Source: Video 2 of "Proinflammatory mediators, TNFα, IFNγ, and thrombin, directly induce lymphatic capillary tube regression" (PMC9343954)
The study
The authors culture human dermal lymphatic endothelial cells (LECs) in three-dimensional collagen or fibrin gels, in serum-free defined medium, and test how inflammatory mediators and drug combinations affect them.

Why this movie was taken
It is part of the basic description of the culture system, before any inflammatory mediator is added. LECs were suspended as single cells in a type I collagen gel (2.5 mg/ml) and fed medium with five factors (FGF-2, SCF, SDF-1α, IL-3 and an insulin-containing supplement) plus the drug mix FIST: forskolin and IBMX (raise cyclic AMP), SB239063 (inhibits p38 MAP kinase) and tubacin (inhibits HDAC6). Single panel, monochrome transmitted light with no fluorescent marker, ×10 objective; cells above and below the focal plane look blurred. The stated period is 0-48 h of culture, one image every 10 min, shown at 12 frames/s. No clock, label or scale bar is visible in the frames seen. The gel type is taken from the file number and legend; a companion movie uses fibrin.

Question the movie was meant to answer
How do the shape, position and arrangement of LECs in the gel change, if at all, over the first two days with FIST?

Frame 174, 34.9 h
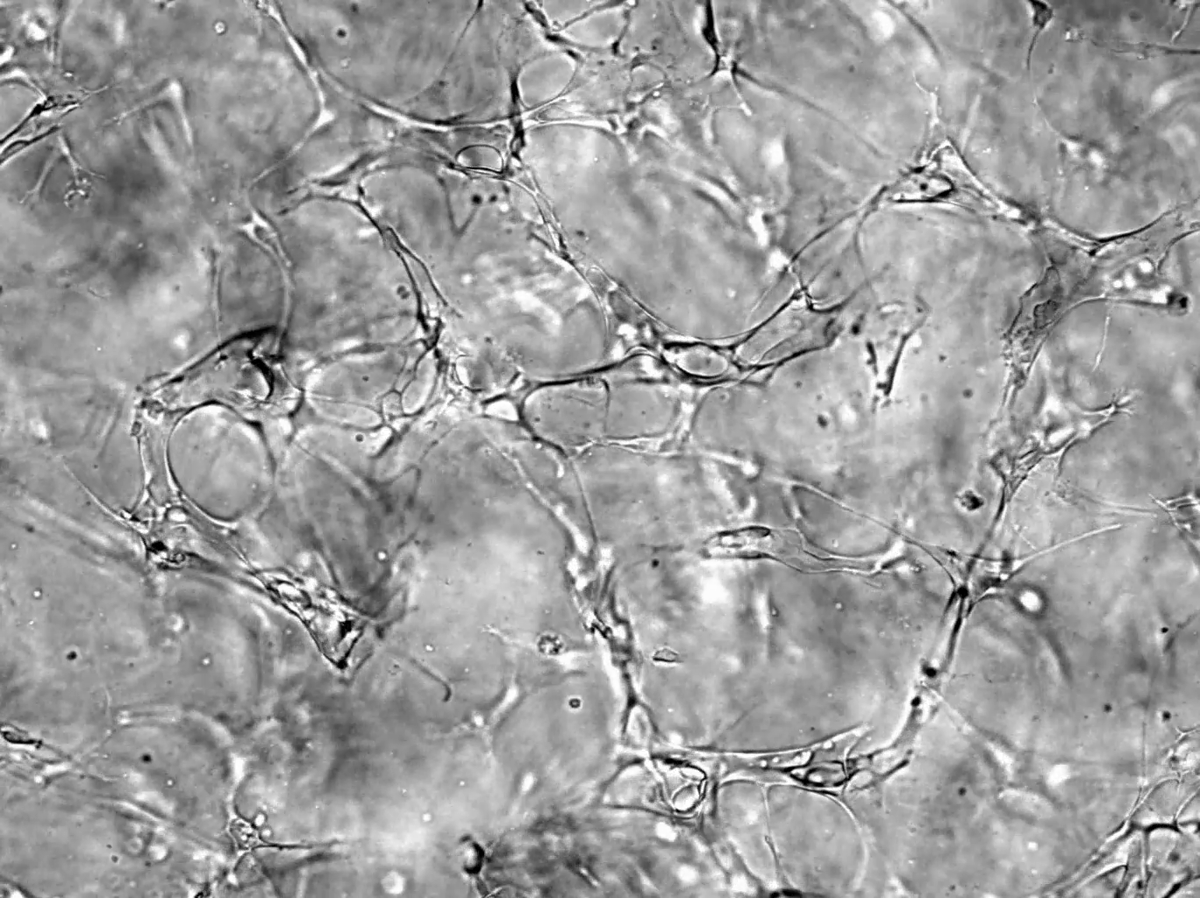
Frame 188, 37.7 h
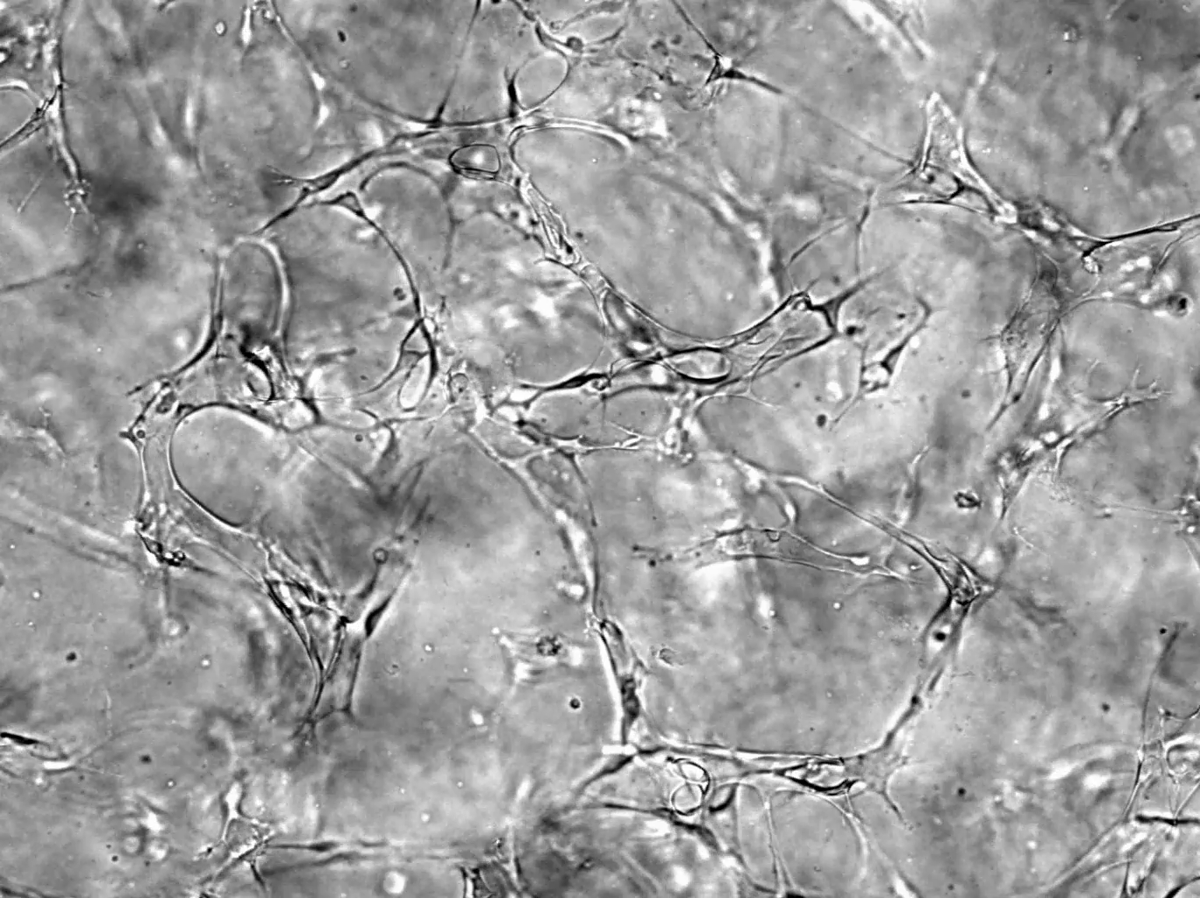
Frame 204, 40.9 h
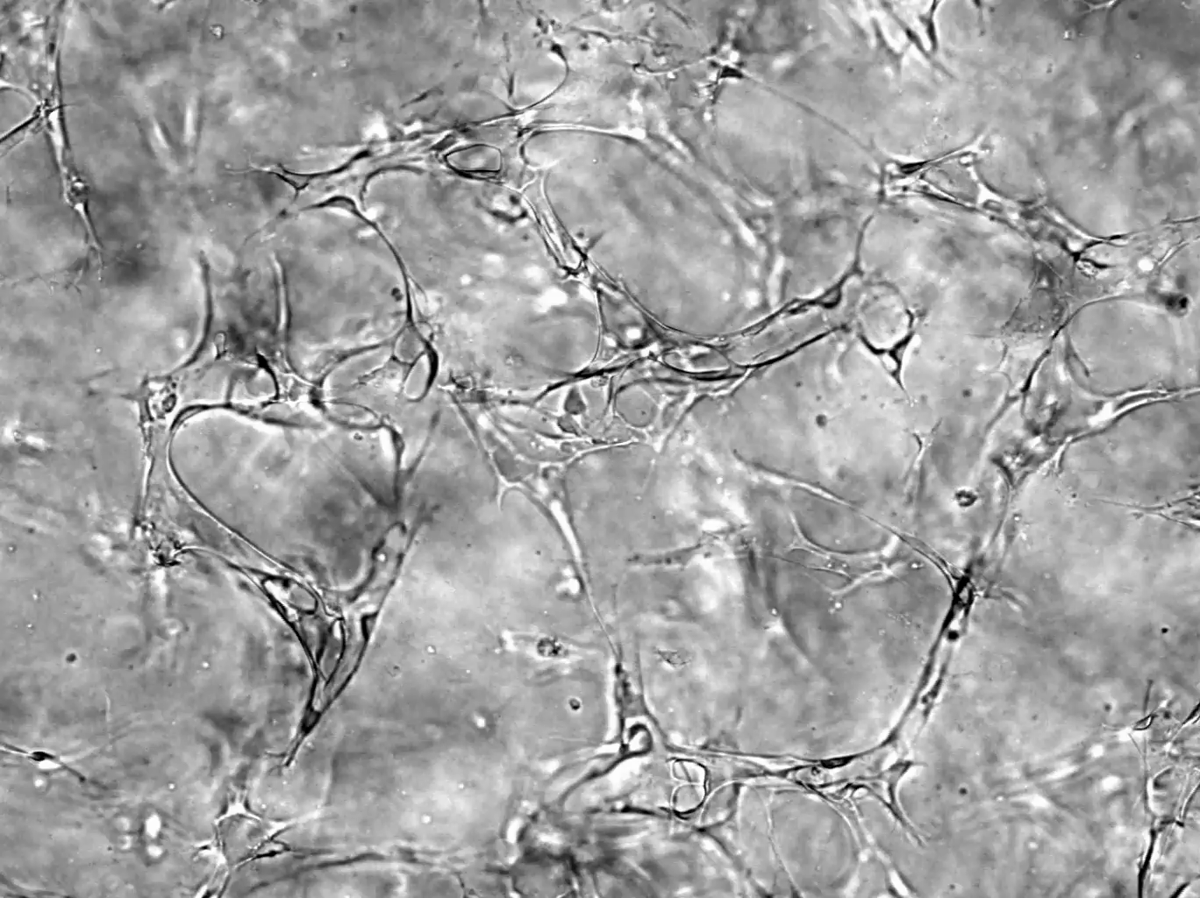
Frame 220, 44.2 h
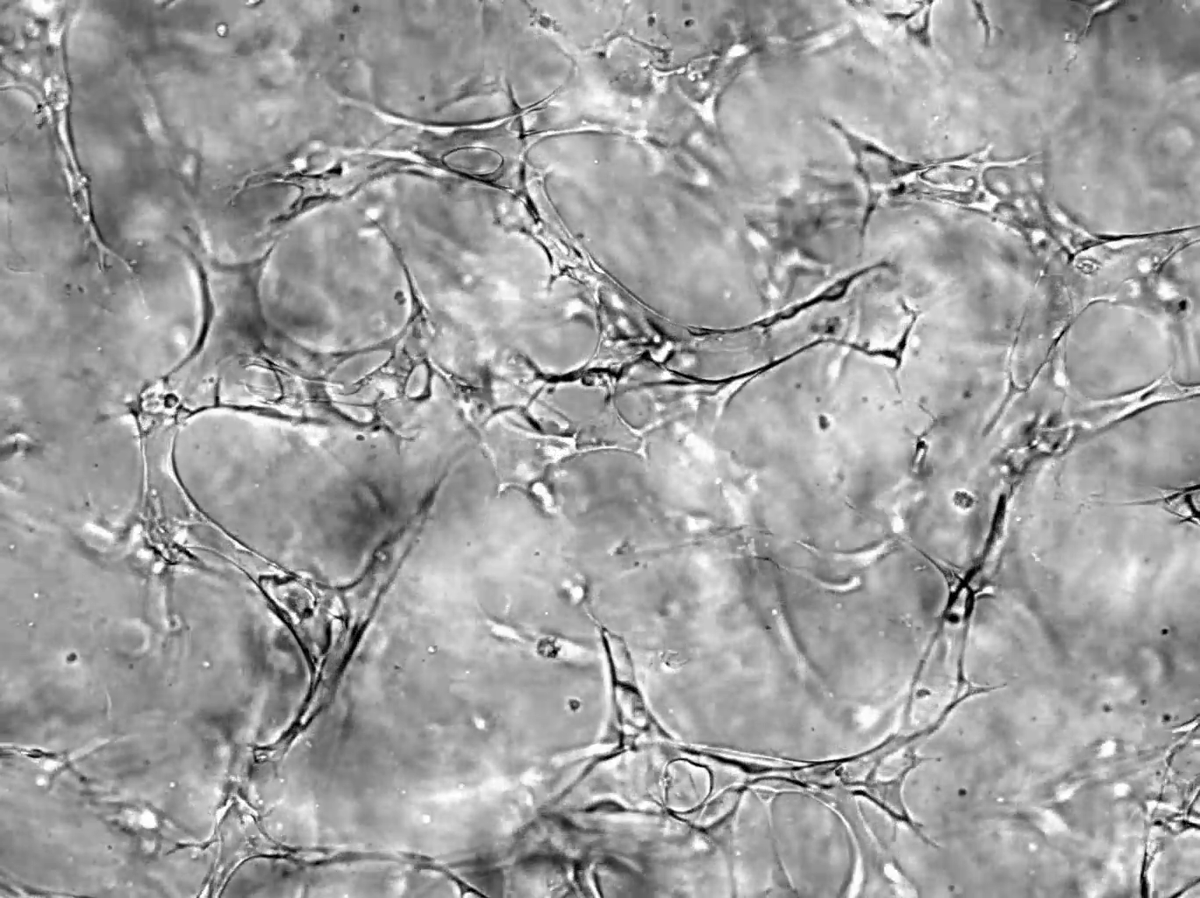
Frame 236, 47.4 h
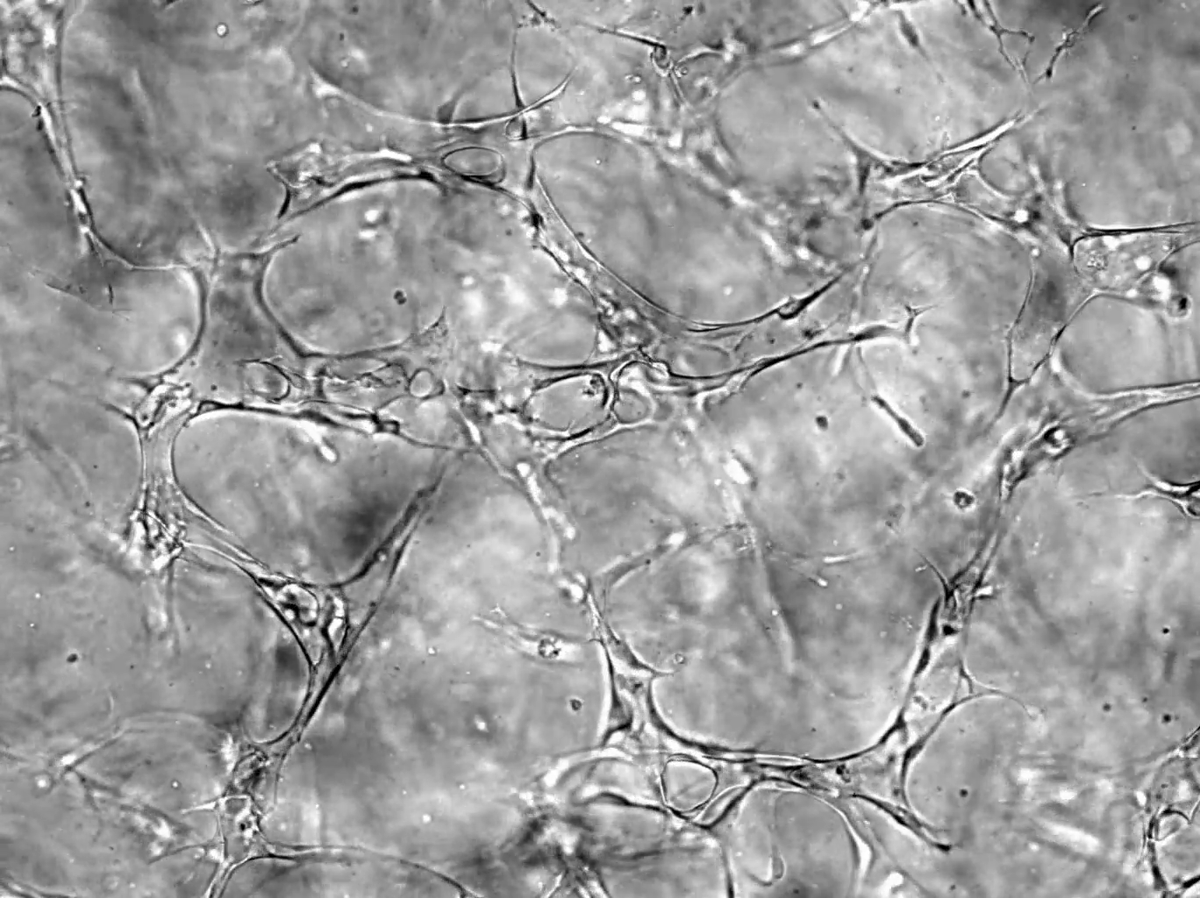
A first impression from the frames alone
Several clear ovals come to lie in series along one horizontal cord. Seen: an oval at the central junction is recognisable from about 33-35 h, is sharp and elongated at 37.7-40.9 h, and becomes smaller and rounder by 46.6-48 h. From about 43.8 h further lens-shaped compartments lie beside it toward the arch, so by 46.6-48 h the cord holds a row of them. Established: in other endothelial cultures, separate vacuoles or lumen segments can later fuse into a tube. Inference: this row may be a multifocal lumen caught before fusion, and it is a better place to look for tube assembly than the isolated compartments in the notes. Overlapping strands could also enclose lens-shaped gaps.

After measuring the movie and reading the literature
Main oval in the row is ringed gel
In a gel culture of human lymphatic endothelial cells, the main oval in a row that looks like a forming tube is best read as a patch of gel ringed by neighbouring cell strands, which then shrank by about 70%, whereas another compartment in the same movie arose inside a cell and grew.

What cannot be tested here comes first: there is no matrix stain, no dye exchange and no depth section, so what fills the ovals and whether they are sealed remain unknown.

The first reader saw clear ovals in series along one cord and suggested a lumen forming in several places before fusing. Ovals are there, but the row is not single file, and thin strands cross part of it.

The central oval can be followed back before the reader's window. At frames 125-144 its site is plain gel, open on the left. A fine process joins upper and lower strands at frames 146-149, and a wall measure rises from 2.6-2.8 to 6.3, although that measure was noisy earlier. Afterwards the oval only shrinks: 1891 to 560 px2, aspect ratio 2.46 to 1.42, over 51 unique images. Drift is about 2 px. This is one event.

The middle compartment is the remnant of a larger mesh. A particle in that mesh stayed still until a strand reached it. The left oval's origin is unresolved.

Five other compartments in the same movie were traced back. Two look like ringed gel, one arises inside a compact cell body and enlarges, and two are unclear. The intracellular one is what a vacuole would look like, and it agrees with the authors' report of vacuolation. Both kinds of space therefore seem to occur in this field.

Shrinkage is not a rule. An automatic count found 6 of 23 compartments shrinking in this movie, 8 of 15 in Video 3 and 6 of 25 in Video 4; in this movie 7 of 23 grew, including a small neighbour of the oval. The clearest repeat is one round window in fibrin, 5755 to 1900 px2. In Video 4, walls between ovals rearrange and fusion is undecided.

I favour ringed gel for the central oval (about 80%), with a lumen at about 8%. The first reader's lumen reading is not supported for this oval and is open for the left one.

The paper reports lumens and endpoint lumen area, not this event; CD31-dark windows appear in its supplemental images without comment. The nearest known result is mesh shrinkage without flow in zebrafish, with small-lacuna closure in 2D. What is left as new is small: one followed event in lymphatic cells in a 3D gel. It is mainly a warning that a clear oval need not be a lumen. Rates per hour are nominal, because 152 unique images do not fit both 10 min and 48 h.

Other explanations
1. Multifocal lumen before fusion (first reader): about 8% for the central oval. For: smooth bright rim, lies in a cord; the authors report vacuoles and lumens in this movie, and one compartment does arise in a cell and grow. Against: ringed from outside, shrinks. Fusion was not established in either direction: in Video 4 separate outlines remain at frame 226, but walls there shift and rearrange.

2. Overlap of strands at different depths: about 7% for the central oval, more for the lenses in the middle compartment. For: crossing lines, shade swings. Against: one continuous outline through more than 50 images.

3. Gel ringed, then digested to a fluid space (outside-in lumen): about 5%. Not excluded.

4. Drift, focus or repeated frames causing the shrinkage: below 2%.

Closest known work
PMC10706262 (passages opened) is nearest: in zebrafish caudal vein plexus, sprout fusion makes pillars and meshes, and without flow all measured ones shrank. Same: strands enclose matrix and a mesh shrinks without flow. Differs: in vivo, venous, confocal; here only 20 of 63 shrank.

PMC12074657 (passages opened): endothelial networks on Matrigel; lacunae fall in number, smaller ones close, mean area rises. Same: small-lacuna closure. Differs: 2D.

PMC8669669 (passages opened): tissue islands vanish as capillaries coalesce in chick CAM. Differs: perfused, in vivo.

PMC5598984 (passages opened): vacuole fusion makes endothelial lumens in collagen, the route the first reader had in mind.

PMC9343954: source paper. Left as new: one directly followed enclosure-and-shrinkage event in lymphatic endothelial cells in a 3D gel.

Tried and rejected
Flood-fill area and lowest-barrier test jumped between frames; discarded. Interior brightness as a guide to contents: rejected, it swings with optics. Reference-particle scatter was inflated by spot hopping (SD 1.4-2.5 px), so drift rests on registration. A general rule that ringed compartments shrink was tested and rejected: 20 of 63 shrank, 27 stable, 16 grew. 'No walls disappear in Video 4', used in my first draft, was withdrawn: a denser series shows walls rearranging. A polygonal compartment near (490,360) was not used because its identity was unclear.

